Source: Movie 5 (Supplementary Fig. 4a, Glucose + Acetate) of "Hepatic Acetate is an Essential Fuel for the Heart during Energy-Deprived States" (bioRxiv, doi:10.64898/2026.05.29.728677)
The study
The authors ask which circulating nutrients the mouse heart can use when food is scarce. They test substrates, including acetate, on isolated perfused hearts, on cultured heart muscle cells and in fasted mice.

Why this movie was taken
It is one of the nutrient-rich recordings of spontaneous beating. Primary cardiomyocytes were isolated from newborn mice (postnatal day 1-3), separated from fibroblasts by pre-plating, and cultured in DMEM. The label "Glucose + Acetate" means that glucose is present and acetate has been added; the acetate dose and time in it before filming are not stated for this movie. No gene knockdown is mentioned for this experiment. It is a single-panel, grey, transmitted-light view from an inverted microscope with a video recorder; there is no fluorescent marker. The printed clock runs from 00:00:00 to 00:00:15, read here as 15 s, over 128 frames (about 0.12 s per frame). Scale bar 20 µm.

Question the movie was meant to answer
How do cardiomyocytes beat when acetate is added to medium that already contains glucose?

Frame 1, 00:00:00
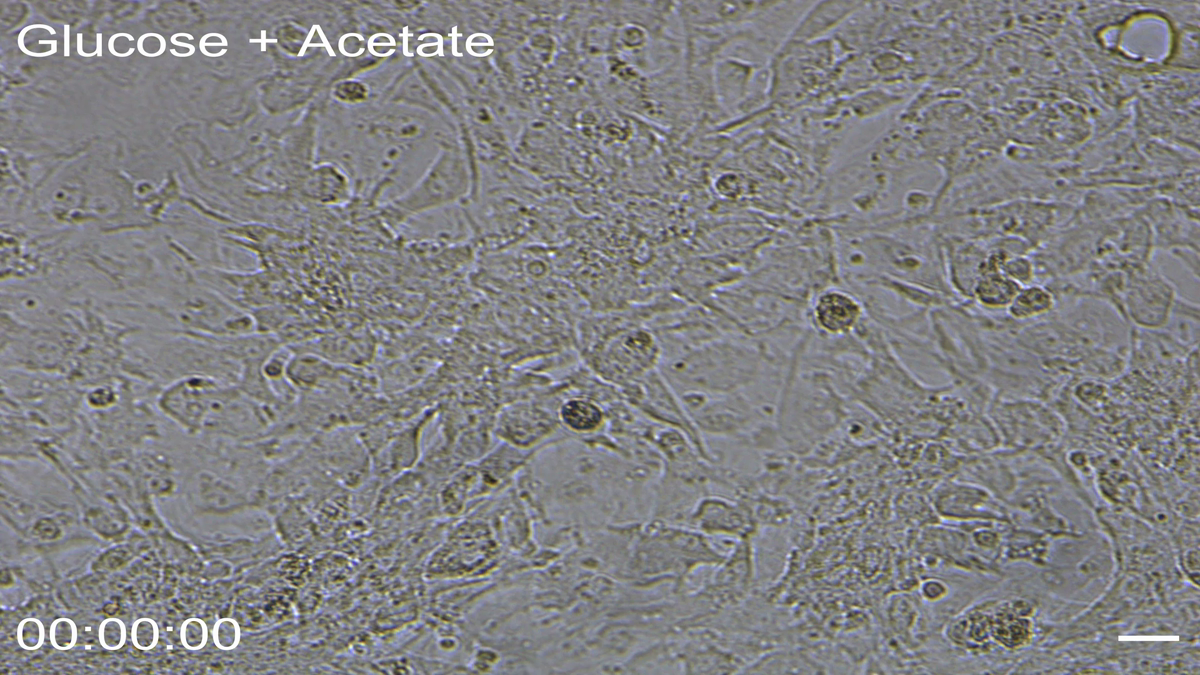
Neonatal mouse cardiomyocytes have attached and spread into a nearly continuous sheet. Granular, thick patches of cell body, probably rich in myofibrils and mitochondria, are joined by thinner, flatter cells. Some of these flat cells may be fibroblasts that escaped pre-plating, but without a marker I can't assign them. The round, dark, granular cells sitting on the layer are probably dying or never spread.

In such cultures, some cells depolarise spontaneously. Calcium entering through L-type channels triggers further release from the sarcoplasmic reticulum, myosin pulls on actin, and SERCA and the sodium-calcium exchanger then clear the calcium so the cell relaxes. Where gap junctions connect neighbours, the beat can spread, and close contacts here make that plausible.

Each cycle costs ATP, for myosin and for ion pumps. Newborn cardiomyocytes rely substantially on glycolysis, while acetate must be activated to acetyl-CoA, at ATP cost, before mitochondria can oxidise it. With glucose already present, the test is whether cells offered this extra fuel beat regularly, and how fast and how strongly.

The layer now looks well attached, with no widespread rounding or detachment. A single frame cannot show whether the cells are contracted, relaxed or quiescent, so this is the shape reference for the coming beats.

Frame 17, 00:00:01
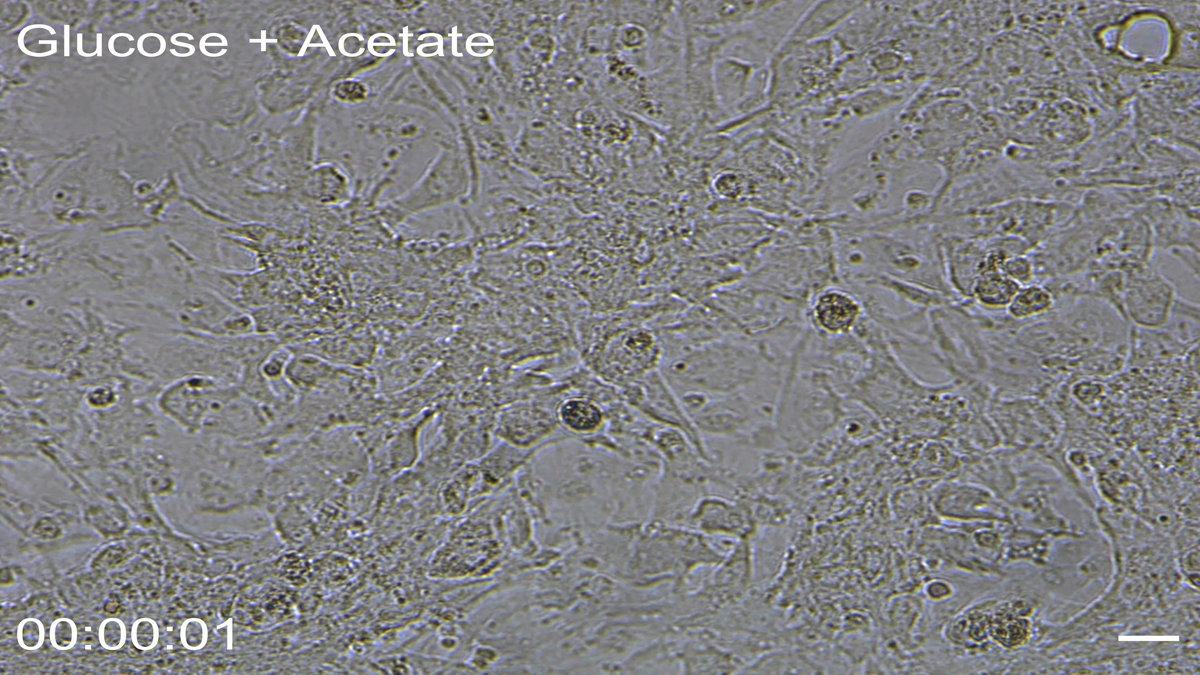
The granular patches are already beating, while most flat cells around them hold still. The left patch, and the granular tissue between it and the lower-right patch, shorten by about 1 µm and return, again and again, about 0.24 s apart for nearly the whole interval. Spindle cells and large round cells stay within about 0.3 µm, which argues against stage drift and suits local actomyosin shortening that tugs on attached neighbours. This makes it more likely that the granular patches are the myofibril-rich cardiomyocytes; the still flat cells could be fibroblasts or quiescent myocytes.

The lower-right patch shortens in the same frames but less evenly. The small round cell at its edge is drawn in by about 2 µm on one beat and only about 0.5-1 µm on the next, several times over. Alternans is possible, with a sarcoplasmic reticulum that refills only partly between quick beats, but the left tissue keeps an even beat size. The lower-right peak may instead fall slightly before or after the frame. Since this cell began near its inward position, the opening image probably caught that patch partly contracted.

The spacing suggests roughly 4 beats per second if the clock is true, though two frames per cycle could disguise another rate. Nothing here separates an acetate effect from beating fuelled by glucose.

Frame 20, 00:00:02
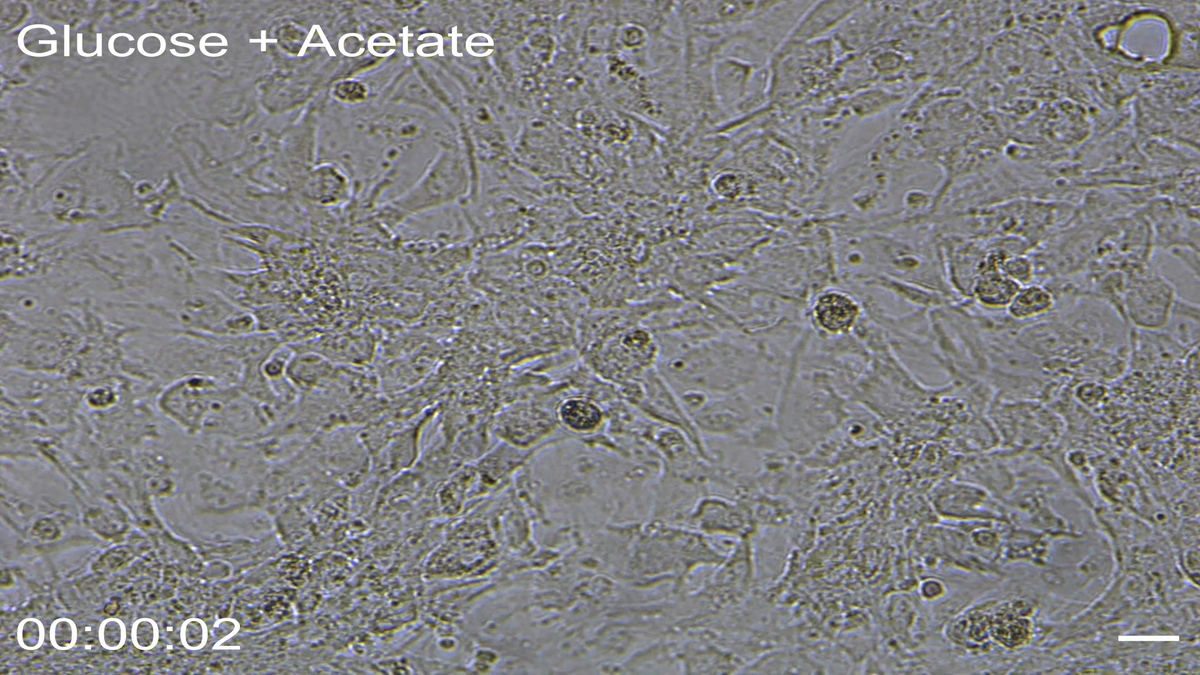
The granular patches keep shortening and relaxing together. The left patch pulls its free edge inward by about 1 µm. Beside the lower-right patch, the small round cell and a speck on the opposite side move toward each other, the speck by about 1 µm each time and the round cell by about 1.3 µm, then 2.5 µm. Such converging motion, while the large dark round cells barely move, means local contraction rather than drift.

The patches shorten, return and shorten again within about 0.36 s. These shortenings keep the 0.24 s spacing, so roughly 4 beats per second still fits, but two frames per cycle is too coarse to fix a rate or to separate rise from relaxation. Recovery this quick implies calcium is cleared promptly, probably by SERCA and the sodium-calcium exchanger.

Both patches are shortened in the same frames, so they are in step to within about 0.1 s. Gap-junction coupling, perhaps through the flat cells between them, is likely, and chance alignment is harder to argue after a run of shared beats. The fuel behind these beats can't be identified from motion.

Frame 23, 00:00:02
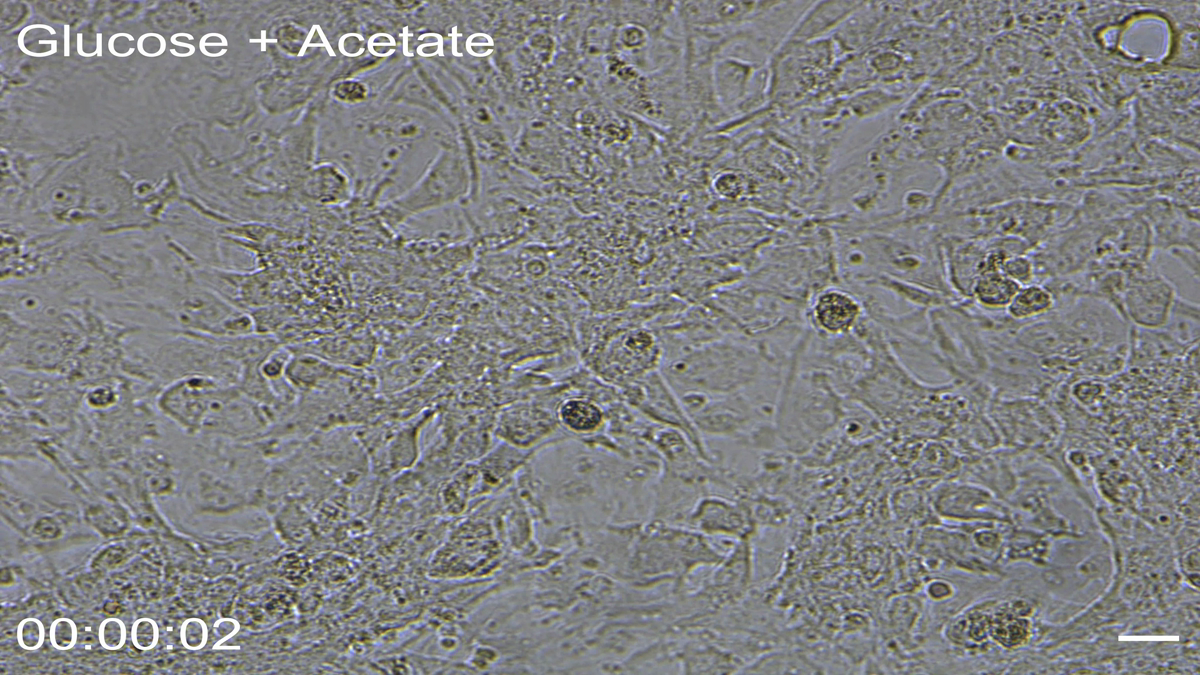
The cardiomyocyte patches keep beating, and this interval runs from a shortened state to a relaxed one. The small round cell and the speck on opposite sides of the lower-right patch, drawn together at the start, end roughly 1-2 µm farther apart. They spread within one frame, are drawn back, then separate again, so a relaxation, a new shortening and another relaxation fit into about 0.36 s. The granular band between the left and lower-right patches shifts by about 1 µm in the same alternation, while the dark round cell beside it barely moves. This extends the contractile tissue into that gap and favours electrical coupling, though passive pulling by neighbours could contribute.

The return is probably elastic recoil, driven by titin, matrix and stretched neighbours once calcium falls and myosin detaches. The alternation still suits about 4 beats per second, but sampling this coarse could disguise another rate. In the middle shortening the small round cell is drawn in less far than before, while the speck and the band move fully. That suits a beat caught slightly off-peak at the lower-right edge better than a weaker contraction of the whole sheet.

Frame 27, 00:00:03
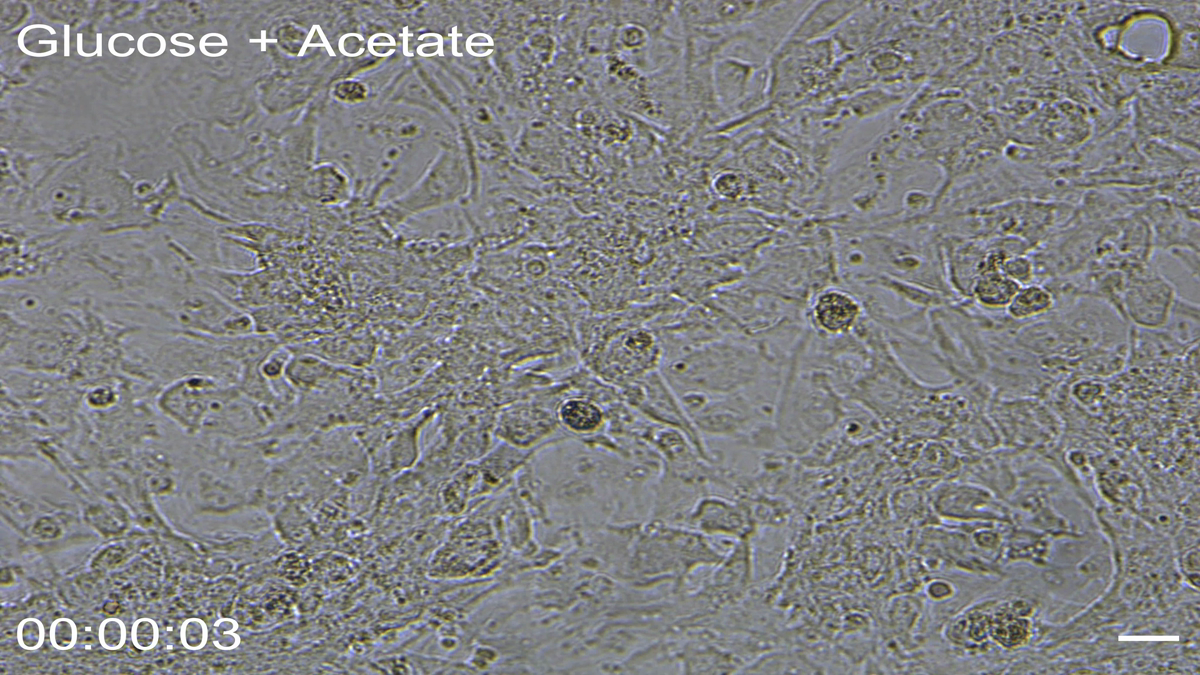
The cardiomyocytes shorten twice within about 0.5 s and relax after each beat. In both, the granular band and the left patch are drawn in by the usual 1-1.4 µm, while the dark round cell stays put. The lower-right patch is uneven: on the first beat its small round cell moves only about 0.5 µm and the speck about 0.8 µm, and on the second about 2 µm and 1.2 µm. The tissue then ends close to its relaxed shape.

The small lower-right movement is therefore not a pause, because the rest of the tissue contracts normally at that moment. Cells there may release less calcium on some beats. They may equally shorten slightly earlier or later than the band, so that the frame misses their peak. If an action potential reaches the lower-right cells at a slightly different time, coupling would give such a small offset.

The two beats keep the 0.24 s spacing, so roughly 4 per second still fits. Full relaxation in between implies that calcium clearance keeps pace. Neither feature can be attributed to acetate here.

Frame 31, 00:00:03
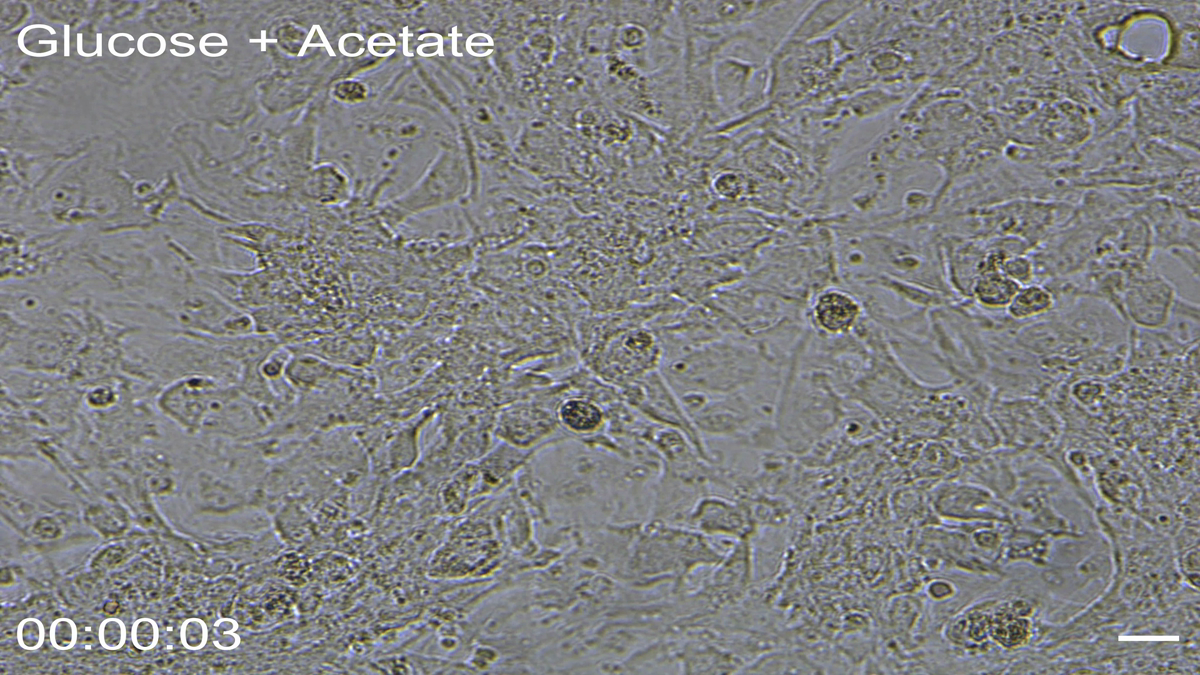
The cardiomyocytes continue their quick beating: a shortening, a relaxation, another shortening and another relaxation fit into about 0.5 s. The band and left patch pull about equally on both beats. The lower-right patch again differs, its small round cell drawn in by about 1 µm on the first and 2 µm on the second while the speck opposite converges, then separating within one frame. A granular, angular cell near the lower-left patch is drawn about 1 µm toward that patch and springs back, while the dark round cell nearby stays fixed. The lower-left tissue therefore probably pulls in the same beats, widening the region that seems electrically coupled, although passive tugging could add to this.

The shortenings still lie about 0.24 s apart, again suggesting roughly 4 per second. At two frames per cycle, a steady rhythm can appear to grow and fade in any region whose peak falls near the edge of a frame. The weaker lower-right shortening may thus be a full beat caught off-peak rather than a smaller calcium release, and the equal pull elsewhere favours that.

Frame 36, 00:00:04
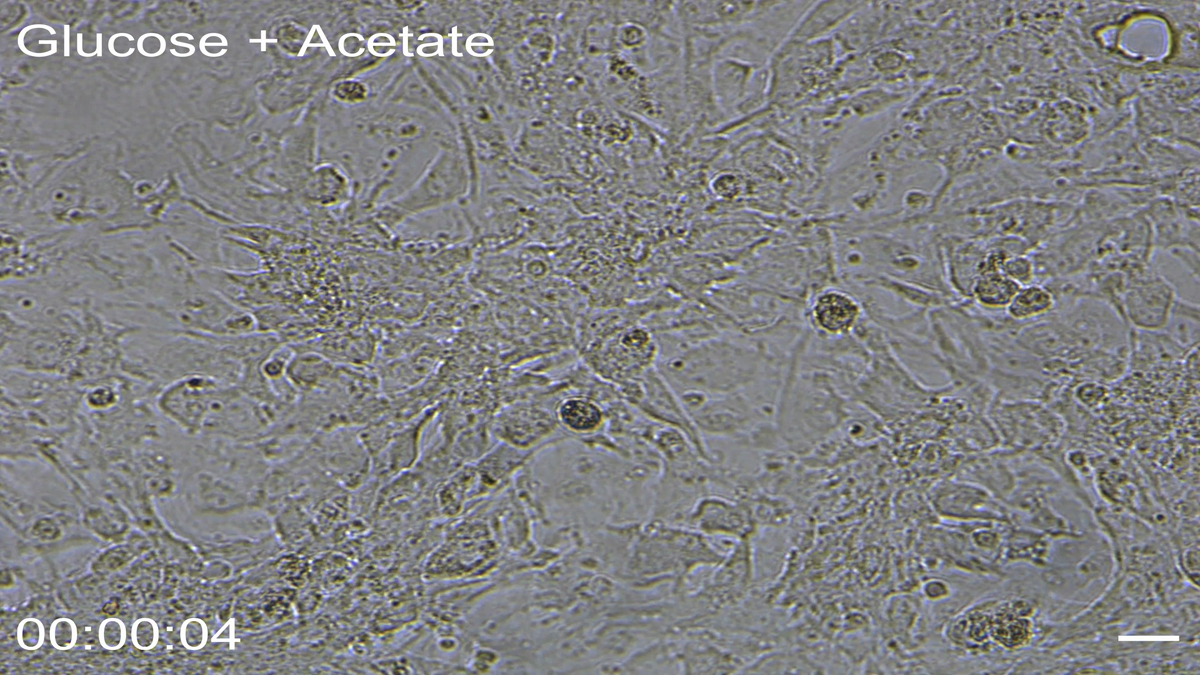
The cardiomyocytes shorten three times, about 0.24 s apart, and the interval ends in contraction. The first and last are full and shared: the speck and small round cell flanking the lower-right patch draw together, the angular cell near the lower-left patch is pulled about 1 µm toward it, and the left patch draws in its free edge. The dark round cell barely moves. Several separate regions pulling repeatedly in the same frames makes chance alignment less likely and strengthens the case for electrical coupling.

The middle beat is staggered. The band and left patch draw in by about 0.9 µm while the lower-right and angular cells move only about 0.5 µm. One frame later the band has let go, but the lower-right and angular cells are still partly drawn in. The lower-right and lower-left tissue thus seem to run slightly out of step with the left and central tissue, by less than about 0.1 s. A small activation delay or slower relaxation could cause this; frames this sparse cannot show which region leads.

The beats keep the earlier spacing, so I see no missed beat or visible fatigue, but four seconds says little about fuel supply or acetate.

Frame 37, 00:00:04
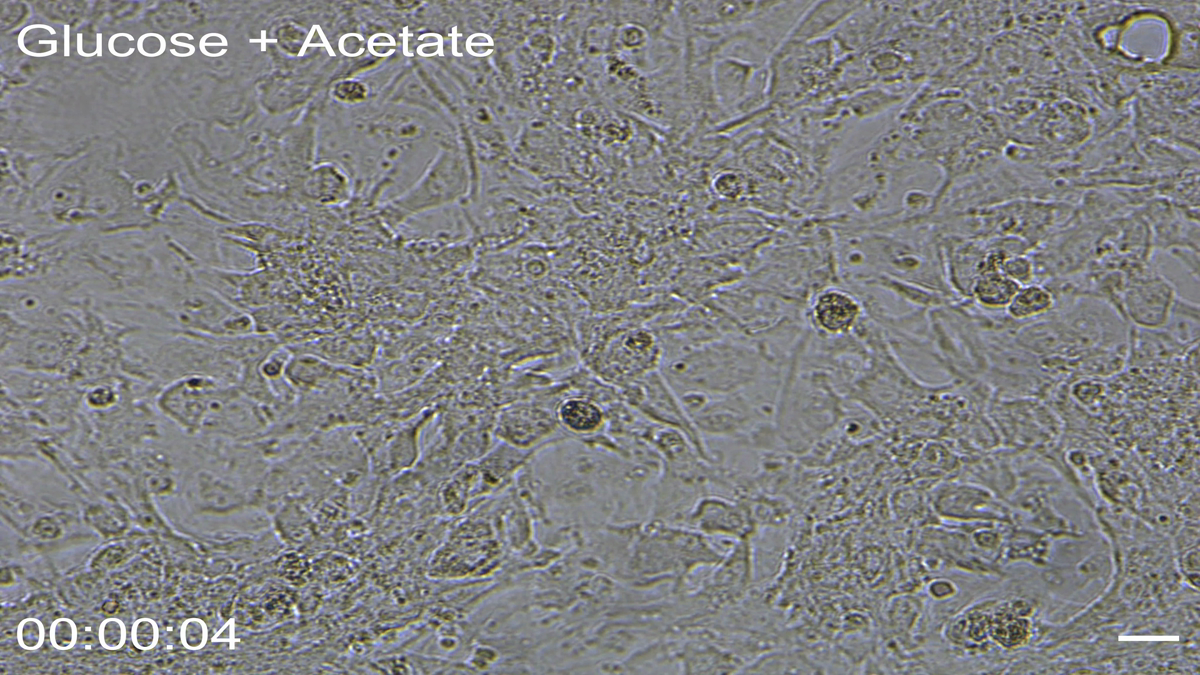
The cardiomyocytes relax from the contraction that closed the last interval, and all the regions I have been following lengthen. The small round cell and speck flanking the lower-right patch move apart by about 1-2 µm each, the left patch's free edge moves back outward, and the angular cell springs about 1 µm away from the lower-left patch. A fold in the granular band recoils about 1 µm the opposite way, toward the lower-left patch, while the dark round cell stays fixed. Opposite recoils within a few cell widths suggest several contractile centres that had been pulling against each other, rather than one patch dragging the whole sheet.

Underneath, calcium has probably fallen enough for cross-bridges to detach, letting titin and stretched attachments restore length. Pumping that calcium out costs ATP, so this near-complete recovery argues against gross energy failure, but it can't say whether glucose or acetate paid. A single return adds nothing on rate.

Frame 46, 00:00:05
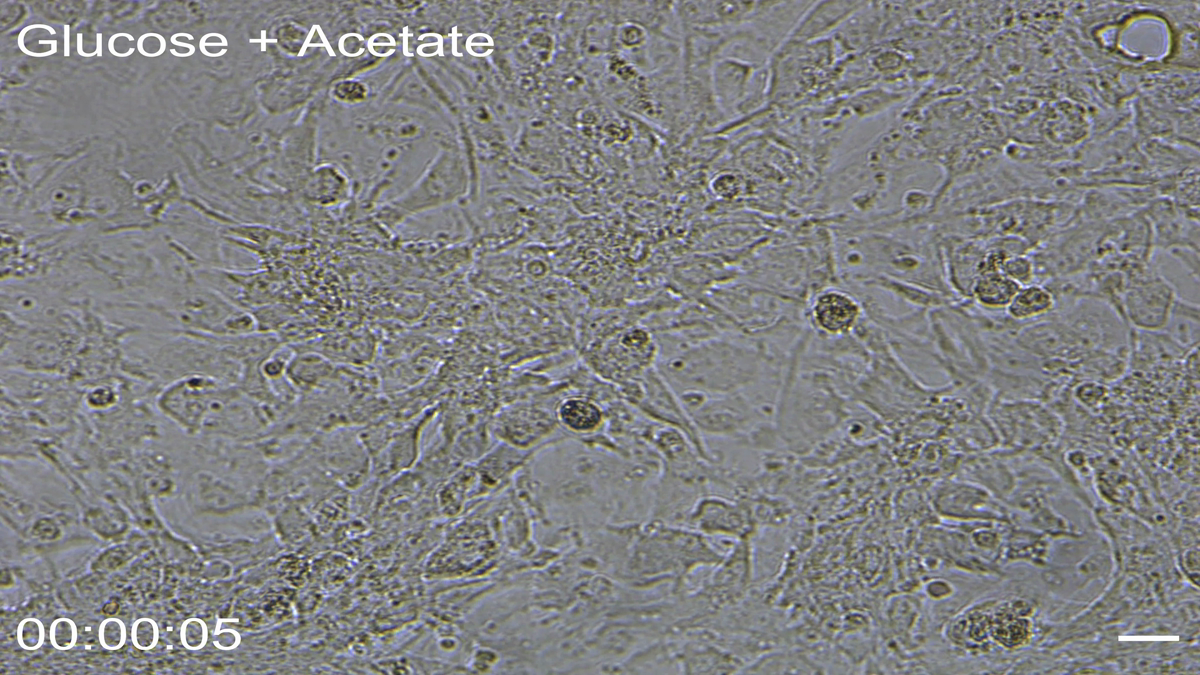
The cardiomyocytes go on beating through this interval, but unevenly, and end in a full shared shortening. The central band and left patch draw in about every 0.24 s, mostly by roughly 1 µm, with one very small shortening early on. A spread cell with a granular cap, next to the fixed dark round cell, is tugged toward the band on these beats, so the band probably generates force or transmits it from neighbours. The lower-right and angular cells follow fully on some beats and hardly on others.

Near the end the two groups separate clearly: the band shortens while the lower-right patch is nearly relaxed, then one frame later the lower-right and angular cells are drawn in while the band is relaxed. In the next frame all contract together. This suits a shared rhythm with a small offset between regions, probably from conduction or different speeds of relaxation, caught at its edges by the frames.

The very small early beat could be an excitation that barely triggers calcium release, or a normal one missed between peaks. Nearly complete relaxation recurs, so calcium clearance keeps pace. Neither the unevenness nor the beating can be linked to acetate.

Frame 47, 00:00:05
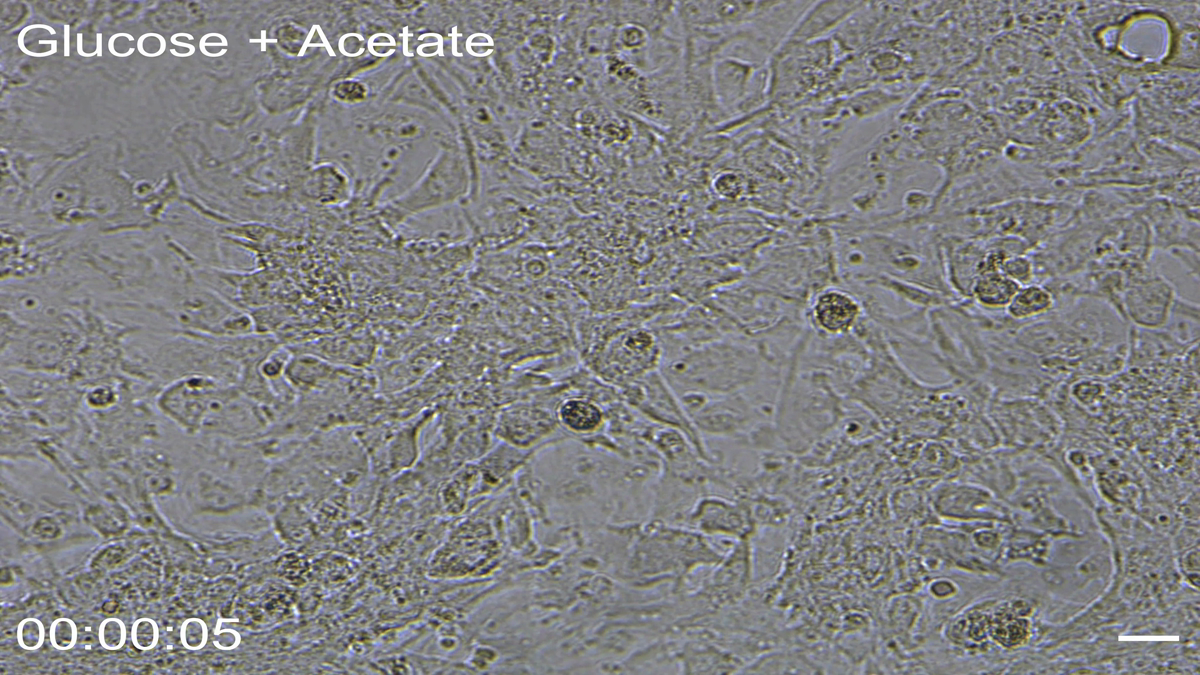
The cardiomyocytes lengthen after the shortening that closed the last interval, and the regions that pulled in together now let go together. The small round cell and the speck beside the lower-right patch move apart, each by about 1-2 µm, and the left patch's granules spread as its edge eases outward. The angular cell returns about 1 µm away from the lower-left patch. The granular-capped cell shifts about 1 µm away from the central band, while the dark round cell beside it stays fixed. This reversal supports the cap being elastically tethered to the band, though not whether it contracts itself.

In newborn rodent myocytes, T-tubules are sparse and the sarcoplasmic reticulum is immature, so the sodium-calcium exchanger carries more of the calcium removal than in adults. Its sodium gradient is kept up by the sodium pump, at ATP cost. This release shows that relaxation still works at five seconds, but adds nothing on beat rate or which fuel pays.

